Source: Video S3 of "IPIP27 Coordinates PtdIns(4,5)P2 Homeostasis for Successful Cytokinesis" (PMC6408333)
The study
The authors work with cultured Drosophila S2 cells and human HeLa cells. They use RNAi to lower the amount of IPIP27 (called dIPIP in the fly), a protein whose human versions were already known to bind the inositol phosphatase OCRL, and ask what role it has in cell division.

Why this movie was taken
To follow living cells through division with and without dIPIP. S2 cells stably express GFP-utrophin (GFP-UTR, binds F-actin, used to label the cell cortex) and mCherry-alpha-tubulin (mCh-tubulin, microtubules). Top row: control cell. Bottom row: cell treated with double-stranded RNA against dIPIP (dIPIP RNAi; imaging after 6 days of treatment). Columns, left to right: GFP-UTR in grey, mCh-tubulin in grey, merge (GFP-UTR green, mCh-tubulin red). Time-lapse fluorescence microscopy, one frame every 7 min; the printed clock runs from 0 to 133 min (the legend gives 16 h for the whole recording). What 0 min refers to is not stated for the movie. No scale bar in the frames shown.

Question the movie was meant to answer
Do cell shape, cortical actin and the course of division differ between control and dIPIP-depleted cells, and if so, when and where?

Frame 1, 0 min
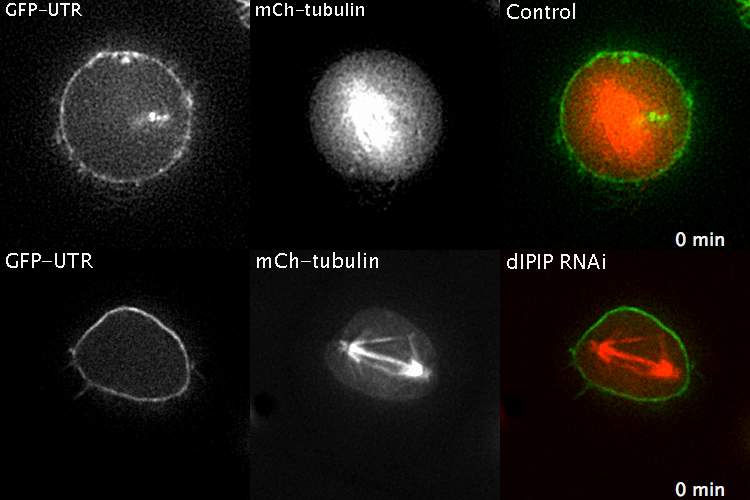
A dividing S2 cell relies on two linked machines: a microtubule spindle that separates chromosomes, and an actomyosin cortex under the plasma membrane that sets cell shape. In animal cells generally, the cortex stiffens and rounds the cell for mitosis. At anaphase, spindle signals activate RhoA at the equator, building a contractile ring while the poles relax. Membrane PI(4,5)P2 helps anchor this cortex. OCRL removes a phosphate from that lipid, so losing its partner dIPIP could plausibly leave cortical actin in the wrong place or amount; the movie tests shape and actin, not the lipid itself.

Both cells appear to be in mitosis before furrowing. The control is nearly spherical, with GFP-UTR marking a thin, fairly continuous cortex plus a few internal actin-rich puncta of unknown identity. Its mCh-tubulin is concentrated in a broad, saturated central mass, probably a spindle, though its poles are unresolved. The dIPIP-depleted cell has a clear bipolar spindle, its microtubule bundles focused at two poles close to the cortex, so depletion has not prevented spindle assembly here. Its cortex is continuous and smooth but rounds the cell less well, and a few thin protrusions extend from it. Chromosomes are unlabelled and the stages may differ, so this shape difference cannot yet be credited to dIPIP loss.

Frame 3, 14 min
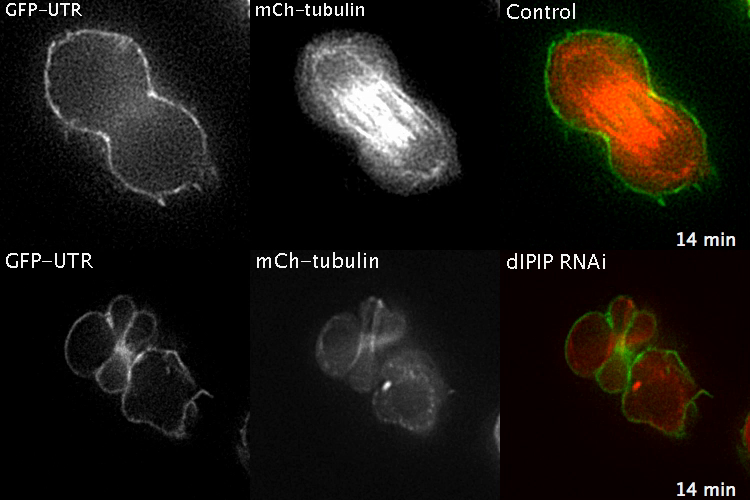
The control cell has entered anaphase and is now cleaving. It was still round at 7 min, then within one frame it elongated along the spindle axis and furrowed from both sides. Dense parallel microtubules span the constriction, confirming that the earlier saturated mass was a spindle. This midzone array probably positions RhoA and the contractile ring. GFP-UTR is modestly stronger at the furrow, while the polar cortex stays continuous and mostly smooth.

The dIPIP-depleted cell has also entered anaphase and is furrowing, ahead of the control, but it loses cortical control as it does so. By 7 min a broad, dense microtubule array, probably the midzone, spans two separating bodies, one of them with an aster at its far end. Several rounded lobes bulge out around this array rather than at the poles. By 14 min the array has narrowed to a few bundles that cross at a tight, GFP-UTR-rich waist, as if a ring had gathered them, with smaller lobes clustered around it between the two main bodies. Cytoplasmic pressure is probably pushing out weakly anchored membrane beside the closing furrow. The lobes have actin rims, so cortex is present there but apparently fails to hold shape. Dying cells also bleb, so later frames must show whether division proceeds.

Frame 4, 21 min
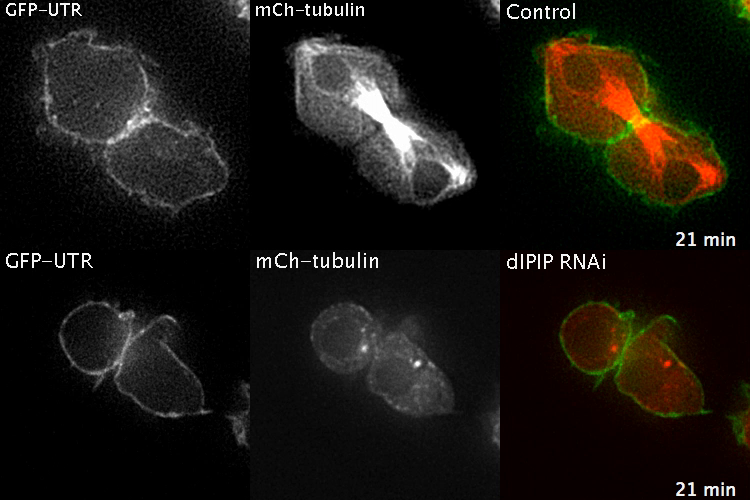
The control cell has nearly finished furrowing. Its contractile ring has pinched the parallel midzone into a tight hourglass of microtubules, and GFP-UTR now runs as a strong band across the division plane. Each daughter contains a round area that excludes mCh-tubulin, probably a re-forming nucleus, with microtubules gathering at its far side. The daughters' outlines are becoming angular and ruffled, which suggests that mitotic rounding is starting to relax.

The dIPIP-depleted cell has resorbed most of its central lobes within 7 min, leaving two main bodies separated by an actin-rich boundary. One lobe and a small bleb persist beside that boundary. Such rapid retraction suggests actomyosin can still pull blebs back, and it weakens the cell-death reading without excluding it. The thin microtubule bundles crossing the middle are gone, and no compact midzone is visible; they may have disassembled or left focus. Each body holds at least one bright tubulin spot, possibly a centrosome. Whether the bodies are fully separated remains uncertain.

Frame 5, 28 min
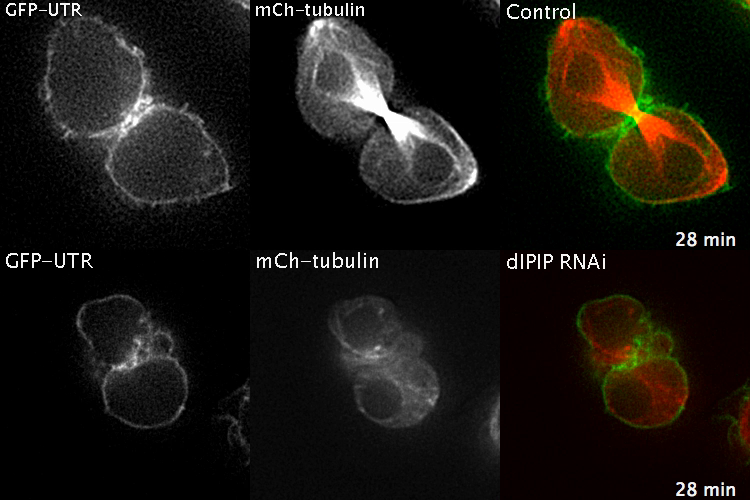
The control cell is moving from furrow closure towards an intercellular bridge. Its midzone microtubules now pass through a single narrow neck and fan out towards each daughter, as expected when a ring gathers antiparallel bundles into a midbody. GFP-UTR beside the neck has become ruffled and clumped, perhaps folded membrane or new protrusions. Microtubules wrap the tubulin-free areas and gather at the daughters' far ends, consistent with nuclear re-formation and interphase arrays.

The dIPIP-depleted cell is blebbing again at the division site, where several small actin-rimmed lobes sit in a GFP-UTR-rich cluster. The retraction at 21 min was therefore temporary, or partly a focus change. The two bodies also reshape, the previously elongated one becoming round, so cortical tension still seems unbalanced. Yet each regains fine microtubules around a clearer tubulin-free area, suggesting mitotic exit and arguing against cell death. Tubulin lines one side of the boundary, but no compact midzone bridges it in this plane.

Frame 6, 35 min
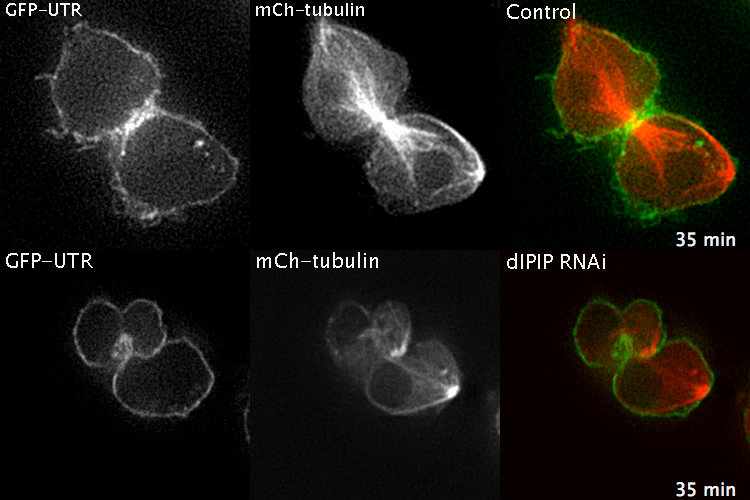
The dIPIP-depleted cell is still failing to hold its shape, but its deformations have changed from a cluster of small blebs to a few large lobes. The upper body is now bilobed, either because a bleb swelled or because the body constricted; a 7-min gap cannot separate these. GFP-UTR rims both lobes but is faint deep between them, so they probably share cytoplasm. The small lobes have given way to a compact GFP-UTR-rich whorl at the junction, perhaps retracted, folded membrane. Microtubules now converge from both sides near this junction, qualifying my earlier doubt about a midzone: a bridge may exist, though continuity is unclear. The lower body has a bright tubulin focus at its far end, much like the control daughters, supporting mitotic exit.

The control's bridge persists while its midzone thins and loosens into fanning bundles. Its daughters extend ruffles and fine protrusions, including away from the bridge, consistent with interphase respreading.

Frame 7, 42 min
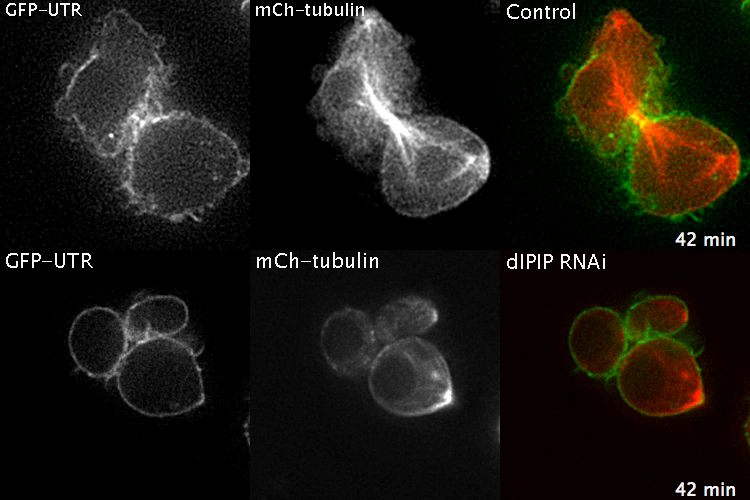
The dIPIP-depleted cell is reshaping again rather than settling into two daughters. Its bilobed upper body now looks like two separate rounded compartments, each rimmed by GFP-UTR, so three bodies meet at the division site. The actin-rich whorl there has loosened into strands, probably as folded cortex unfolded or was remodelled. My inference of shared cytoplasm between the upper lobes is now less secure, although a neck could lie out of plane. One upper lobe has a large tubulin-poor area, possibly a nucleus, while the other has a tubulin focus at its far end. The converging microtubules at the junction are no longer evident, so the possible bridge is again unsupported. The lower body stays intact and tapers at its tubulin focus.

The control keeps a continuous bridge, its midzone compacted into a slender bundle rather than loosening further. One daughter rounds out; the other extends small rounded, actin-rimmed protrusions, so peripheral lobes alone are not specific to depletion. Their small size and the stable two-daughter layout are what differ.

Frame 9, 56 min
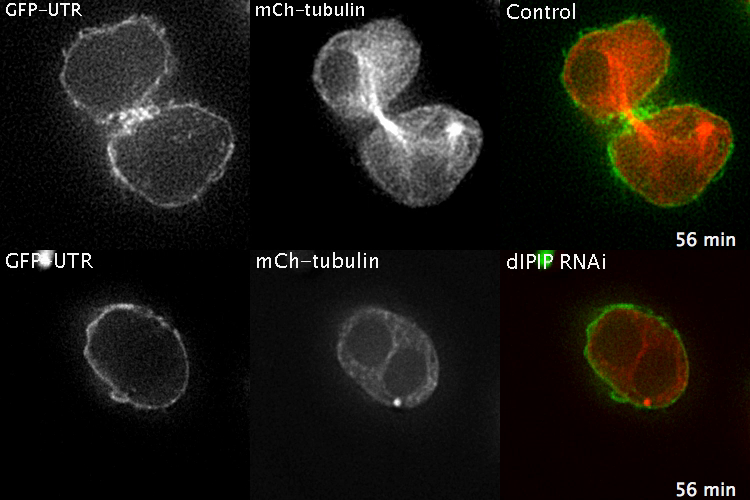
The dIPIP-depleted cell has apparently failed cytokinesis: its furrow has regressed and the bodies have merged into one binucleate cell. At 49 min the two upper lobes had rejoined, leaving two bodies with a deep cleft and a GFP-UTR boundary. Microtubule bundles from both bodies then met at a narrow point in that boundary, close to its brightest GFP-UTR spot, which revives the case for a thin bridge although its continuity is unresolved. By 56 min a single oval cortex encloses two round, tubulin-free areas, almost certainly nuclei. Only a thin strip of tubulin-containing cytoplasm lies between them, with no actin boundary. So the compartments that looked separate at 42 min were probably still connected, and the constriction opened within about 7 min. The furrow ingressed and gathered microtubules but probably could not be stabilised while the cortex kept deforming. A bright tubulin spot near the cortex may be a centrosome. Nuclear re-formation argues further against cell death.

The control keeps its slim microtubule bridge, flanked by clumped GFP-UTR. Its ruffled daughter has drawn in its larger protrusions and rounded up, so that respreading was temporary. The other daughter's tubulin focus has brightened and moved inward, probably a centrosome building an interphase array.

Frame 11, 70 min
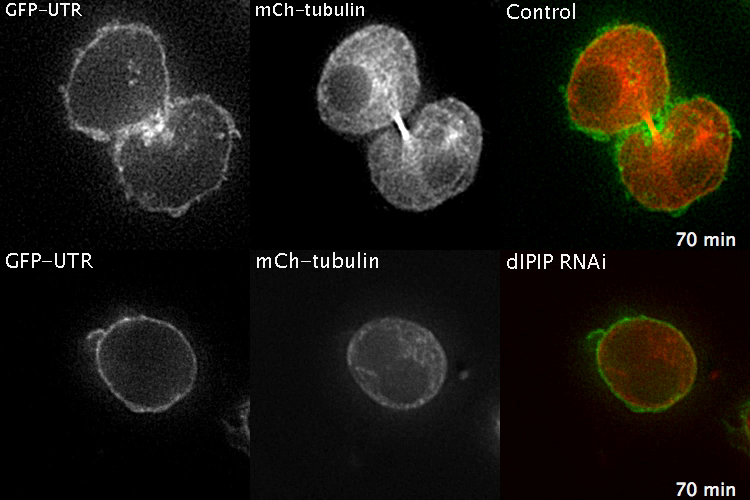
The dIPIP-depleted cell now stays a single binucleate cell, and its cortex has quietened. It rounds up from an oval inside a smooth, continuous GFP-UTR rim, with no new cleft or actin boundary, which strengthens the reading of failed cytokinesis. Two tubulin-poor areas, the probable nuclei, remain pressed together, though their border is less distinct by 70 min. Only small actin-rimmed protrusions appear, on one side at 63 min and the opposite side at 70 min. The large deformations therefore coincided with division, probably because contractility was high then and fell after mitotic exit. The bright tubulin spot fades and is lost, by dispersal or by leaving focus.

The control cell consolidates its bridge. Microtubules that fanned into the daughters have largely gone, leaving a short, dense, straight rod, as expected of a maturing midbody whose bundled microtubules outlast their neighbours. One daughter's bright tubulin focus breaks into a looser patch by 70 min, probably as its interphase array spreads. Abscission is not visible.

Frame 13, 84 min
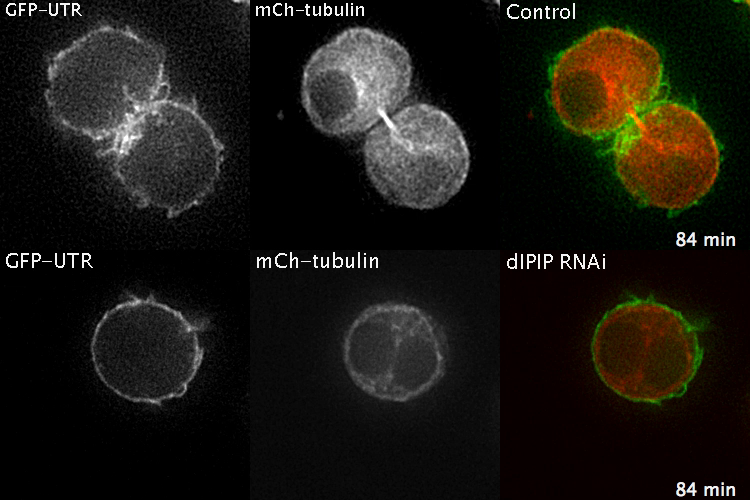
The dIPIP-depleted cell is settling into a stable binucleate interphase state. It becomes almost circular, and the two tubulin-poor areas again stand out as large round compartments, separated by a thin strip of microtubule-containing cytoplasm without GFP-UTR. Their blurred border at 70 min was therefore probably a focus effect, not nuclear fusion. GFP-UTR stays in a continuous rim, and the only deformations are short ruffles and fine protrusions, more numerous by 84 min. These resemble the control daughters' ruffles, so the cortex now behaves much like a normal interphase one; dIPIP loss seems to matter most during division, at least in this cell.

The control daughters stay joined by a straight microtubule rod, which at 84 min runs into a faint bundle inside one daughter. That daughter's bright tubulin patch has dispersed into a diffuse network. Actin-rich ruffles persist beside the bridge, and at 77 min both daughters hold several bright internal GFP-UTR puncta, like the few seen earlier in one or other daughter; most are gone from this plane by 84 min. They are possibly actin-coated vesicles taken up from the ruffling surface. The furrow has held for about 70 min, the stability the depleted cell lacked, but abscission is still not visible.

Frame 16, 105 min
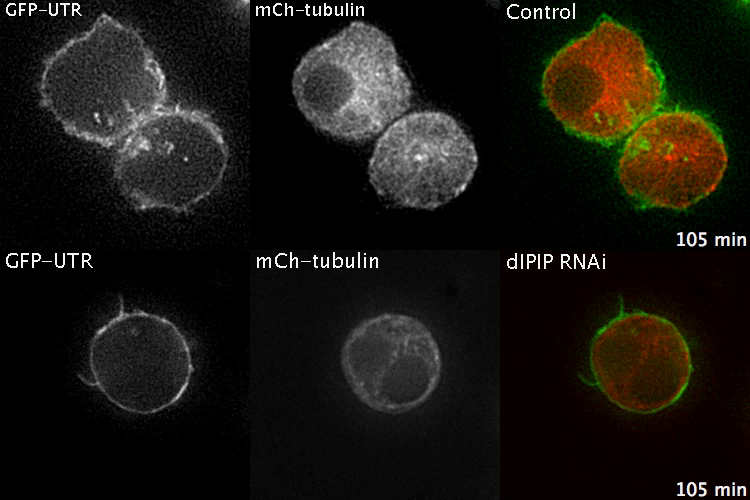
The control daughters appear to be losing the microtubule core of their bridge. The midbody rod shortens by about a fifth between 91 and 98 min and is absent at 105 min, with a narrow tubulin-free gap between the cells. Its bundles probably disassembled as the midbody matured, although the bridge may have tilted out of the plane. A midbody ring can outlast its microtubules and still direct abscission later (PMC7575755), so this does not prove separation. Internal GFP-UTR puncta, present on and off in the daughters since 35 min, are again seen in both from 91 min, some ring-like by 105 min; actin-coated vesicles remain possible. The daughter with the clear nucleus also changes shape, extending a blunt point away from its sister.

The dIPIP-depleted cell stays binucleate, with a smooth cortex and a few fine protrusions. Its paired nuclei shift from nearly side by side to an oblique arrangement, and one of them becomes fainter, probably sliding partly out of the plane. They are still separated by microtubule-containing cytoplasm without an actin boundary, so nothing suggests another attempt at cleavage.

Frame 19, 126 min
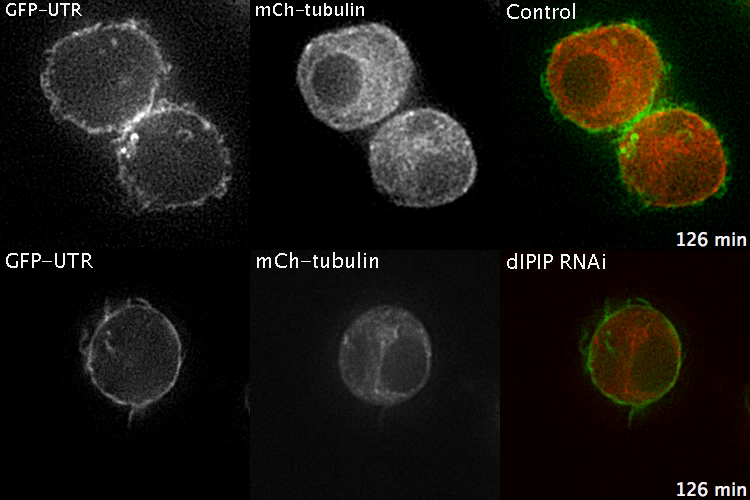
The two outcomes are now holding steady: two daughters in the control, one binucleate cell after dIPIP depletion. The control's microtubule rod has not reappeared since 105 min, which makes loss of the bridge microtubules likelier than a brief focus shift. Abscission remains unproven, because strong GFP-UTR persists where the daughters touch and a thin connection could lie out of plane. The daughter with the clear nucleus draws in its blunt point by 119 min and rounds up, while both extend small ruffles around their edges. The other daughter's faint tubulin-poor area, last distinct at 70 to 84 min, becomes easier to see, probably its nucleus returning to focus. Bright GFP-UTR structures beside the contact at 126 min, some ring-like, fit actin-coated vesicles or folded membrane.

The depleted cell's paired nuclei turn until they lie side by side, separated by a microtubule-rich strip without an actin boundary; the nuclei or the whole cell may have rotated. Its edge is almost bare at 119 min, then ruffled at 126 min, when a small curved GFP-UTR structure also lies inside, near the ruffled edge. That structure could be internalised membrane or an infolded ruffle. Its round body does not deform, so the cortex stays active without repeating the division-stage lobes.

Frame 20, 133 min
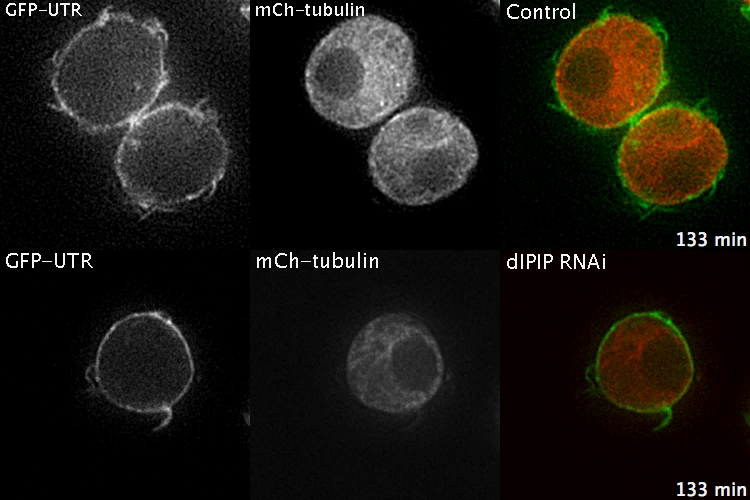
The two outcomes persist to the end of the movie, so the lasting difference is between a completed furrow and a regressed one. The control daughters still touch along a GFP-UTR-rich contact with no microtubule bridge, so abscission stays likely but unproven. The lower daughter's tubulin-poor area is now clearer, bordered by a band of microtubules, supporting a nucleus in each daughter. Its bright ring-like GFP-UTR structures have faded to a small patch, either because their actin coats disassembled or because they left focus.

The depleted cell now shows only one clear nucleus, with a microtubule network where the other lay. The second nucleus has probably moved out of the plane as the pair keeps turning; fusion is less likely, since the visible nucleus has not obviously enlarged. Its cortex remains smooth and round, with a hooked protrusion and a small loop. This single pair of cells places the defect in cortical control during division, but cannot show how often it occurs or whether PI(4,5)P2 causes it.

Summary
Animal cell division couples a microtubule spindle to an actomyosin cortex: the spindle midzone positions the furrow, and the cortex must hold shape while the furrow closes. The control cell was round at 0 min, furrowed by 14 min, and gathered its midzone into a narrow bridge by 28 min. A compact microtubule rod persisted to 98 min and was absent from 105 min, leaving two touching daughters; abscission was not demonstrated.

The dIPIP-depleted cell began with a bipolar spindle and a continuous cortex. By 7 min it had entered anaphase with a dense midzone-like array, and actin-rimmed lobes had erupted around it; by 14 min the furrow had gathered these microtubules into a narrow waist. The lobes retracted and re-formed through 42 min. Tubulin-free areas, probably re-forming nuclei, were clear by 21 min in the control and 28 min in the depleted cell. Microtubules of the two bodies converged at the constriction at 35 and 49 min, so a thin bridge may have formed. The furrow then regressed, and by 56 min one cortex enclosed two probable nuclei. The cell rounded up over the next half hour, with only small protrusions. Mitotic exit therefore probably continued while cytokinesis failed, perhaps because the unstable cortex could not sustain the furrow.

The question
Yes, these two cells differ, mainly during division. The control had small ruffles and a lasting furrow (14–98 min). The depleted cell formed large, shifting lobes and GFP-UTR clusters at the division site (7–42 min; clear at 14 and 28 min), then became binucleate (56 and 84 min). Spindle assembly (0 min), midzone formation (7 min) and initial furrowing (14 min) were not prevented; what failed was holding the shape and the furrow. Cortical behaviour looked largely normal after about 70 min.

The movie answers partly. It shows clearly where and when these cells differ, but one cell per condition gives no frequency and cannot exclude an off-target effect. Single-plane images leave bridge continuity uncertain, and unlabelled chromosomes limit stage matching. PI(4,5)P2 was not imaged here. In earlier fly work, loss of OCRL put this lipid and furrow proteins on endosomes and cytokinesis failed (PMC9776629), a plausible but untested route in this cell.

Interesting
1. The depleted cell's lobes cluster near its equator and many retract within 7 to 14 min. Membrane attachment may be weakest there, or contractility may be misplaced; in S2 cells, loss of anillin or septin also causes excessive furrow blebbing (PMC7575755). The location is fairly certain, the cause is not. In another movie from this study, a HeLa cell depleted of IPIP27A also deformed around its equator after anaphase but kept two daughters, so blebbing need not end in regression. Image myosin II, anillin, active RhoA and a PI(4,5)P2 sensor every few seconds, with dIPIP rescue.

2. The two probable nuclei stay pressed together and change orientation between 84 and 126 min; one fades from the plane, and only one is clear at 133 min. Microtubules or their centrosomes may hold and turn the pair, or the whole cell may rotate. I am moderately confident of the reorientation, less of its cause. Use z-stacks with histone, centrosome and cell-surface markers, and depolymerise microtubules.

3. The control daughters carry internal GFP-UTR puncta on and off from 35 min, in both daughters by 77 min, some ring-like later near their contact. The undivided depleted cell shows only faint or single ones, such as a curved structure at 126 min. They could be actin-coated vesicles taking up membrane after division, or folded surface. Confidence is low, and brightness differs between rows. Test with a fluid tracer, a membrane dye and z-stacks in many cells of both kinds.

